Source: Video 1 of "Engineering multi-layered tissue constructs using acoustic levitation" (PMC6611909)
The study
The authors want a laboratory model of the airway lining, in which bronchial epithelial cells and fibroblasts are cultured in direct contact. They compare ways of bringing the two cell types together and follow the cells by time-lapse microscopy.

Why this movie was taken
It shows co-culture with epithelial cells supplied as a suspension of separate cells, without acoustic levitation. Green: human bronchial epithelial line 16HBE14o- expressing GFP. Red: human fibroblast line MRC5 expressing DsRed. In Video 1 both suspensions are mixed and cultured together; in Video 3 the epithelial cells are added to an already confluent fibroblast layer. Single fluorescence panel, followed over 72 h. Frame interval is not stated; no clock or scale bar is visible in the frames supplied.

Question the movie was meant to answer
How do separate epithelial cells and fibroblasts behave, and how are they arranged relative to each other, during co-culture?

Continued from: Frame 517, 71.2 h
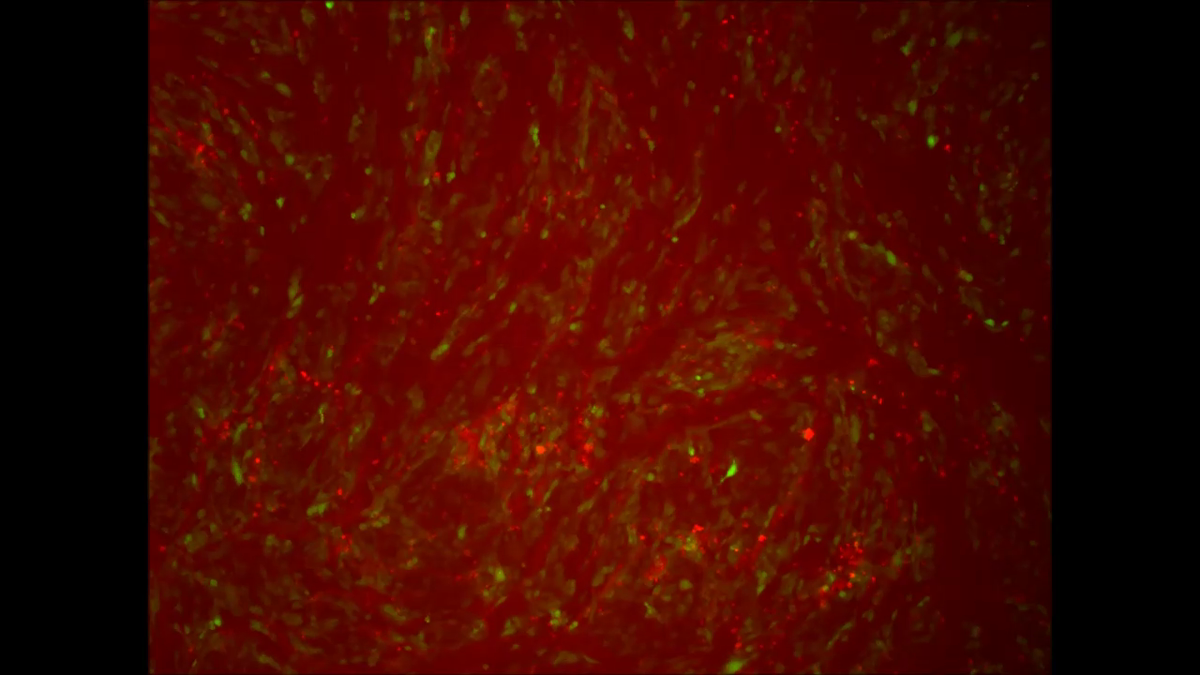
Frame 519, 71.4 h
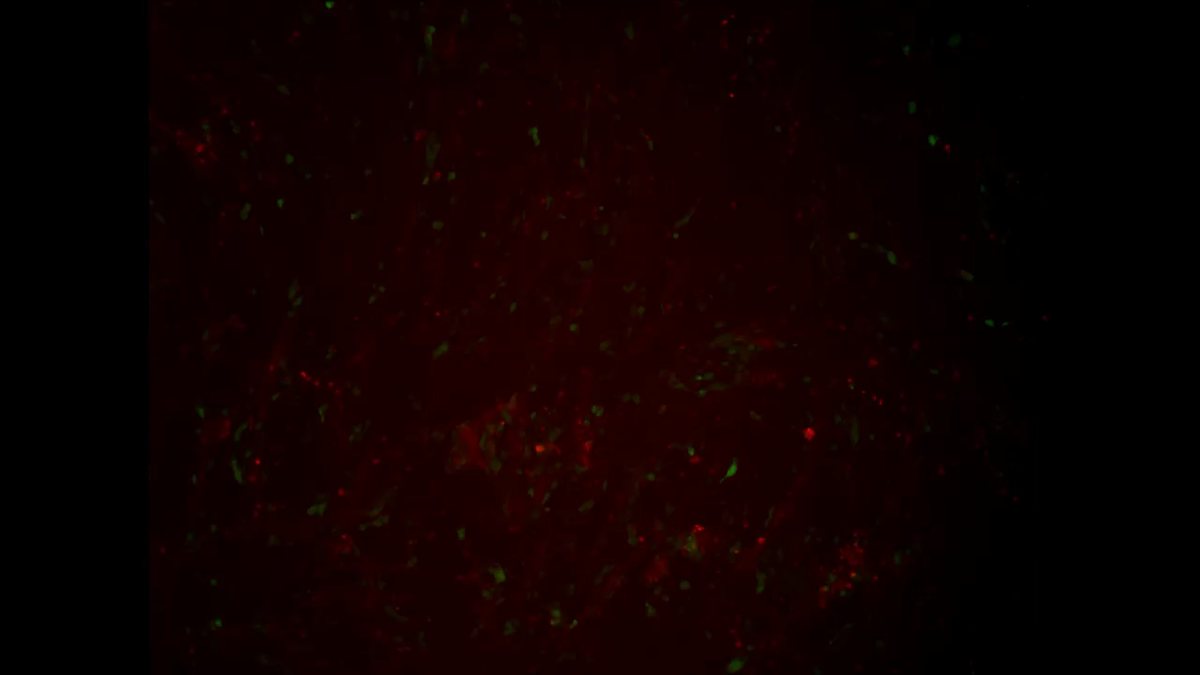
The co-culture itself does not visibly change in these last minutes. Both GFP and DsRed drop between one image and the next, and the cell-free background falls with them, so this is an imaging change rather than cell death or loss of expression. Epithelial cells that vanish from the dim patches are probably still there, just too faint to see.

The cells that remain visible have not moved relative to one another. The bright epithelial cell below the right-hand island keeps its tapered body and tail, so it is still attached, and the island's brighter cells keep their elongated arrangement. The dense centre of the lower epithelial patch also persists, without clear rounding or division.

The DsRed-bright bodies hold their places, and left of the island some DsRed signal forms a broad patch rather than specks. That area therefore probably includes spread or piled-up fibroblasts as well as possible debris. The dimming prevents any fresh test of epithelial cover, so the last reliable view remains a partly joined cover below the island and separate patches and files elsewhere.

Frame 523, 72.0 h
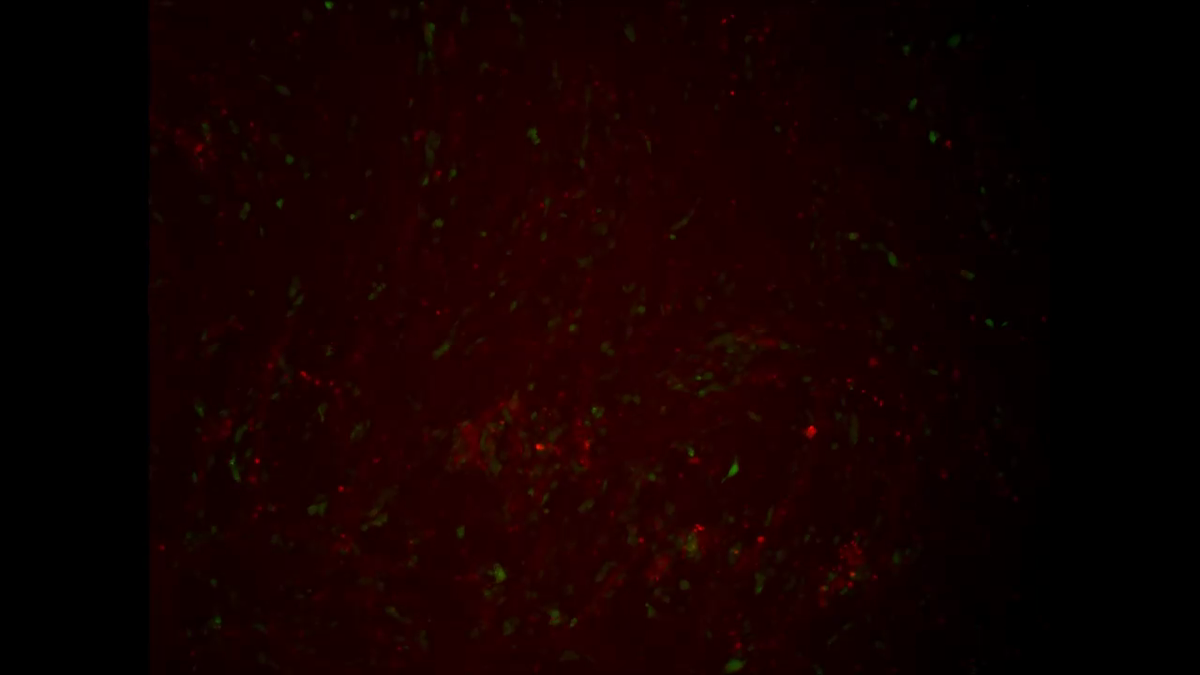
The co-culture ends without visible reorganisation: over these last 40 minutes or so, epithelial cells and DsRed-bright fibroblasts keep their positions relative to one another. The bright epithelial cell below the right-hand island holds its tapered body and thin tail, so it is still gripping the layer, and the island remains drawn out along the neighbouring fibroblast band. Some faint cells and fibroblast streams in the centre are slightly easier to make out while the signal stays low, which supports the reading that dimming hid cells rather than removed them.

By 72 h, epithelial cells supplied singly have attached, aligned, gathered into islands and then spread into a cover that was partly joined when last clearly seen, at 71.2 h. Cadherin cohesion probably gathered the islands, and spreading along the fibroblasts later widened and joined them, so the two cell types end interleaved, with neither clean sorting nor a complete epithelial layer. Whether cells lie above or between fibroblasts remains unresolved without depth information.

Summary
MRC5 fibroblasts, already spread in aligned streams with gaps at 0 h, provide the surface on which single, round 16HBE cells settle. By about 1.4–2.2 h many epithelial cells point along those streams more often than chance, and by 6 h many are short and drawn out, probably by integrin-based contact guidance. From about 15 to 41 h they gather into files and flat islands, leaving wider gaps, as expected if cells meet and hold one another through cadherins. Preformed clumps spread late: the upper-left chain draws out by 10.6 h, while one right-hand clump stays compact until about 35 h and is a broad island by 41.4 h. From about 49 h epithelial cover rises again: that island grows about 1.6-fold from 41 to 68 h as it thins, and patches below it join, until by 69.8 h only narrow bands along the fibroblast streams divide them. Elsewhere islands and files stay separate. The large rise and falls in DsRed, and the late loss of GFP, also affect the background, so they do not measure growth or death.

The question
The movie answers partly. Separately delivered epithelial cells attach, align with fibroblasts (2.2–6.1 h), assemble into scattered islands (41.4 h) and then form a partly joined cover (69.8 h) interleaved with fibroblast streams. Neither complete sorting nor a complete epithelial sheet is seen, in keeping with the authors' description of a random mixture. The 72.0 h frame is too dim to test cover by itself; 60.1–71.2 h is the better evidence. Widefield images cannot show whether epithelial cells lie above, between or beneath fibroblasts, and haze hides the later fibroblast layer. The study's other two films are phase-contrast records of a preformed sheet and of single cells on a confluent fibroblast layer, so this is the mixed-suspension culture, although its fibroblasts had spread before filming. In the sheet film the epithelium advances with a sharp, continuous margin, unlike the scattered patches here, but the prior fibroblast layer differs too, so delivery method alone cannot be credited.

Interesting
1. Many large, bright fibroblasts at 0 h give way to small DsRed-bright bodies by 41.4 h. High expressors may die or round up, or DsRed may collect in lysosomes or debris; changing exposure complicates this. Confidence is moderate for the change, low for its cause. Test with fixed exposure, a death dye, a lysosomal marker and fibroblast-only cultures.

2. One bright epithelial cell rounds by 38.8 h, looks paired at 43.3 h, is single by 47.0 h, shows thin processes from 55 h and is a spindle by 65.1 h. This could be failed division followed by recovery. It can be followed from image to image, so confidence in its identity is moderate, in the cause low. Test with nuclear and membrane reporters and frequent imaging.

3. Several epithelial islands have brighter borders around dim middles at 41.4–60.1 h. They may hold thin inner cells or encircle fibroblasts. The pattern is moderately certain, its meaning is not. Test with confocal sections stained for E-cadherin, vimentin and nuclei.

